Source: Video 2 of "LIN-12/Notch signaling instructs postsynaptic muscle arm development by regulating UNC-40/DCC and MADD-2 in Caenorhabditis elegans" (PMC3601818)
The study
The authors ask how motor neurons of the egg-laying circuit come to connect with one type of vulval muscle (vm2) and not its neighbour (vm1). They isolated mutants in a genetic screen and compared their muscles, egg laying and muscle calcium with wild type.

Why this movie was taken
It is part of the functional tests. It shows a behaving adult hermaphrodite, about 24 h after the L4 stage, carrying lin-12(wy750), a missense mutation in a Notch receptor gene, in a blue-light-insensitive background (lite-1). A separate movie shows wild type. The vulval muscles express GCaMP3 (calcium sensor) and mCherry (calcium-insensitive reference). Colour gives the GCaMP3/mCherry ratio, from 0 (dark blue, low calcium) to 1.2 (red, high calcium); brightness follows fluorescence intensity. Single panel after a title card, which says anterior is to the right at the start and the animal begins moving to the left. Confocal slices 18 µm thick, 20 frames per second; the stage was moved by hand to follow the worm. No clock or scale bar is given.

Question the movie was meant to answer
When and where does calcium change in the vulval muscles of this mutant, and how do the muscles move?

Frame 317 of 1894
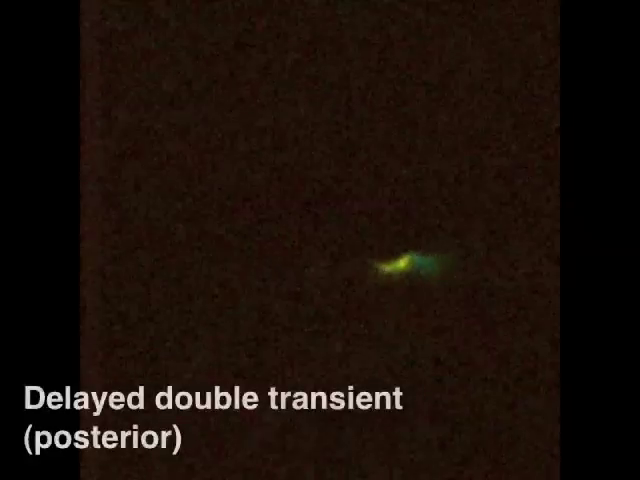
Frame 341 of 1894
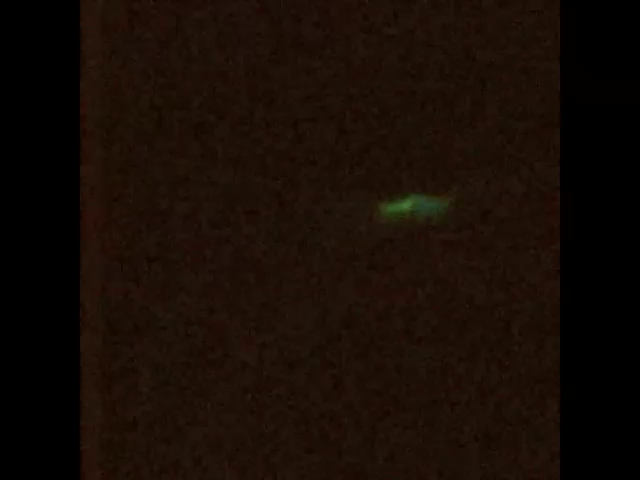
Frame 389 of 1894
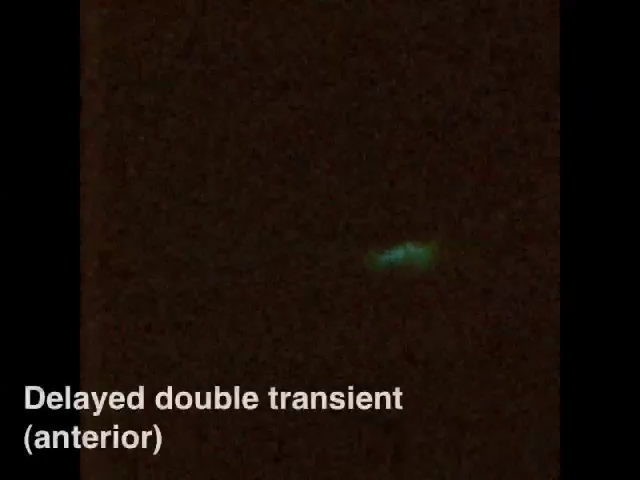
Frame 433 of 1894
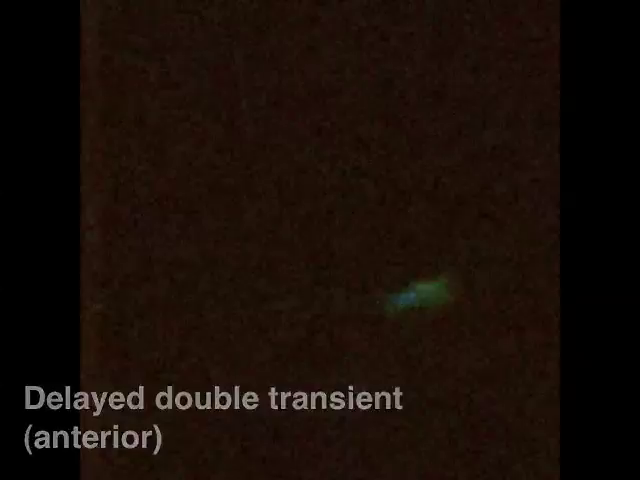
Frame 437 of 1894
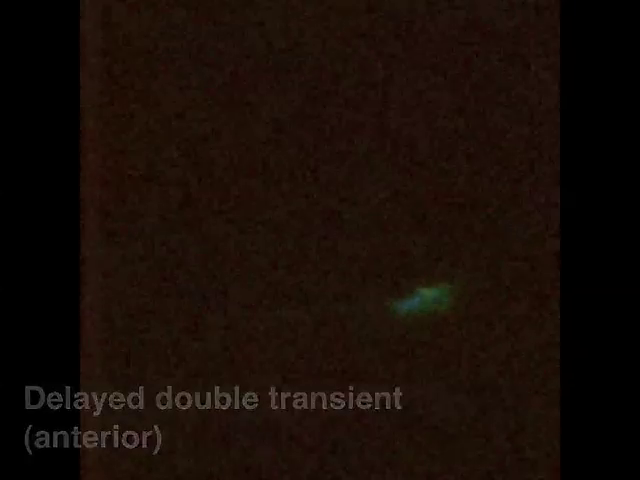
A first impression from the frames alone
The two groups alternate more regularly than independent twitching predicts. Taken in order from the notes, the transients run A P A A P A P A P A A P (7 anterior, 5 posterior). Neighbouring events switch side 9 times out of 11. Random shuffling of 7 and 5 events gives about 5.8 switches on average, and 9 or more in roughly 4.5% of orders. The stretch from about 41 to 56 s is a strict A-P-A-P-A chain. The authors' labels split this activity into singles and delayed doubles, but it may be a loose antiphase rhythm. That would weaken the idea, favoured in the notes, of two simply independent muscles. Possible causes are a shared alternating drive (for example locomotor motor neurons), mutual inhibition, or independent firing with each group less excitable just after its own event. The anterior refiring at about 84 and 86 s limits the last of these. The test is post hoc, on one animal with few events.

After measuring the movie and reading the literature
Front-back muscle turns no more than chance
In one recorded mutant worm, the front and back egg-laying muscles change sides in 9 of 11 successive calcium events, an order already printed in the paper, and once each side's own timing is kept this is no more alternation than chance can give.

The key test, whether side depends on previous side across many animals, cannot be run here: the movies offer one lin-12 animal and one apx-1 animal. What can be tested in this one does not support the idea.

Egg laying needs the anterior and posterior vulval muscles to contract together. In lin-12(wy750) the vm2 arms that receive the egg-laying synapses are missing and the two sides fire apart. The first reader saw that the sides seem to take turns and proposed a loose antiphase rhythm.

The turns are real. I tracked the muscles, split them and decoded colour to ratio. Twelve events run APAAPAPAPAAP, 9 changes of side in 11, checked by eye. The same order is printed above the trace in Fig 2F, 12 of 12. The reader's shuffle, 0.045, is correct. The seconds are not: the file plays at about 29-30 fps.

The inference fails at the null model. Shuffling labels lets one side fire twice in quick succession, which a muscle with a roughly two-second transient seldom shows. Keeping each side's own intervals gives P = 0.135; sliding one train along the other gives 0.25; a dead time of 48 frames gives 0.11. Small shifts of onset change nothing. The test is weak: only 10 or 11 changes would have passed. Dropping or merging one anterior event lowers the naive value to 0.024, and adding the printed apx-1 trace, 7 of 9, gives 16 of 20, P = 0.066-0.086 against own-interval nulls. A modest bias remains possible.

Could a shared body-bend drive explain the pattern? Normal twitches are phased with bends, and vm1 is innervated by VB6 and VA7 (PMC5142809). Using muscle axis angle as a rough bend signal, 10 of 12 onsets here fall on one side of the swing (P 0.007-0.018). But measured only before onset, so that contraction cannot move the axis, this drops to 9 of 12 (P = 0.054-0.056, 40-frame window). In wild type it is 5 of 6 or 4 of 6, neither significant, and in apx-1 only 1 of 4. I therefore withdraw it as evidence; it is a lead.

Against strict antiphase, both sides are at high calcium together at frames 1125-1133, and two of 11 pairs repeat the same side. Wild type is nearly locked, correlation 0.96 against 0.05 here. The apx-1 movie shows A, P, A, P, too few to test.

So the order is confirmed and already published. Extra regularity is not established, its cause is untested, and nothing here reaches beyond the two mutant animals counted.

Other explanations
1. Uncoupled groups sharing a body-bend drive from VB6/VA7 (about 45%, one version of the best explanation). For: wild-type twitches are bend-phased (PMC5142809, read); the source assigns delayed doubles to single bends. Against: my angle proxy holds in this animal only (10 of 12) and not in wild type (4-5 of 6) or apx-1 (1 of 4).
2. Uncoupled groups, recovery time only, no shared bend timing (about 25%, other version). For: fits the switch count. Against: the one-animal bend signal.
3. True dependence on the previous side, from antiphase drive or mutual inhibition (about 12%). For: 9 of 11, and 16 of 20 with Fig 2G. Against: own-interval P 0.066-0.25; overlap at high calcium; AA repeats. I cannot exclude it.
4. Detection limit, second same-side events hidden in a decay (about 15% as main cause, and contributes to 1 and 2). For: transients decay over about 60-80 frames, like A-P lags of 44-76. Against: A1673 and A1721 are resolved 48 frames apart.
5. Tracking or side swap (under 3%). Order agrees with captions and Fig 2F in 12 of 12 events.

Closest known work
PMC3601818 (source, opened) is nearest: same recording, same printed order, same asynchrony. Left as new: only the question of whether side depends on the previous side, and the answer here is not shown.
PMC5142809 (Collins et al. 2016, opened in passages): wild-type twitches phased with body bends, vm1 innervated by VB6/VA7; animals without HSNs show asynchronous anterior and posterior contraction like these mutants. Differs: no order or antiphase analysis in the passages read.
PMC7341117 (opened): vm1 integrity; my search terms found nothing on alternating calcium.
Collins and Koelle 2013 not found in the open set; known only as cited in PMC5142809.

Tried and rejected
Bend-phase claim of my first report narrowed: it does not hold in wild type (5 of 6, or 4 of 6 before onset) or apx-1 (1 of 4), and in this movie weakens to 9 of 12 (P = 0.054-0.056) when measured in the 40 frames before onset. First segmentation lost the muscle in dim stretches; second lost the dim lobe beside a bright one, so the threshold was lowered. Two runs stopped unfinished; apx-1 was read from the earlier kymograph. Label shuffling with gaps of 80 frames or more leaves too few orders and forbids the observed one. No cuts found in the main movie after the title. A and P onsets are not drawn together: 4 of 5 P within 90 frames of an A, 2.9 expected, P = 0.28.

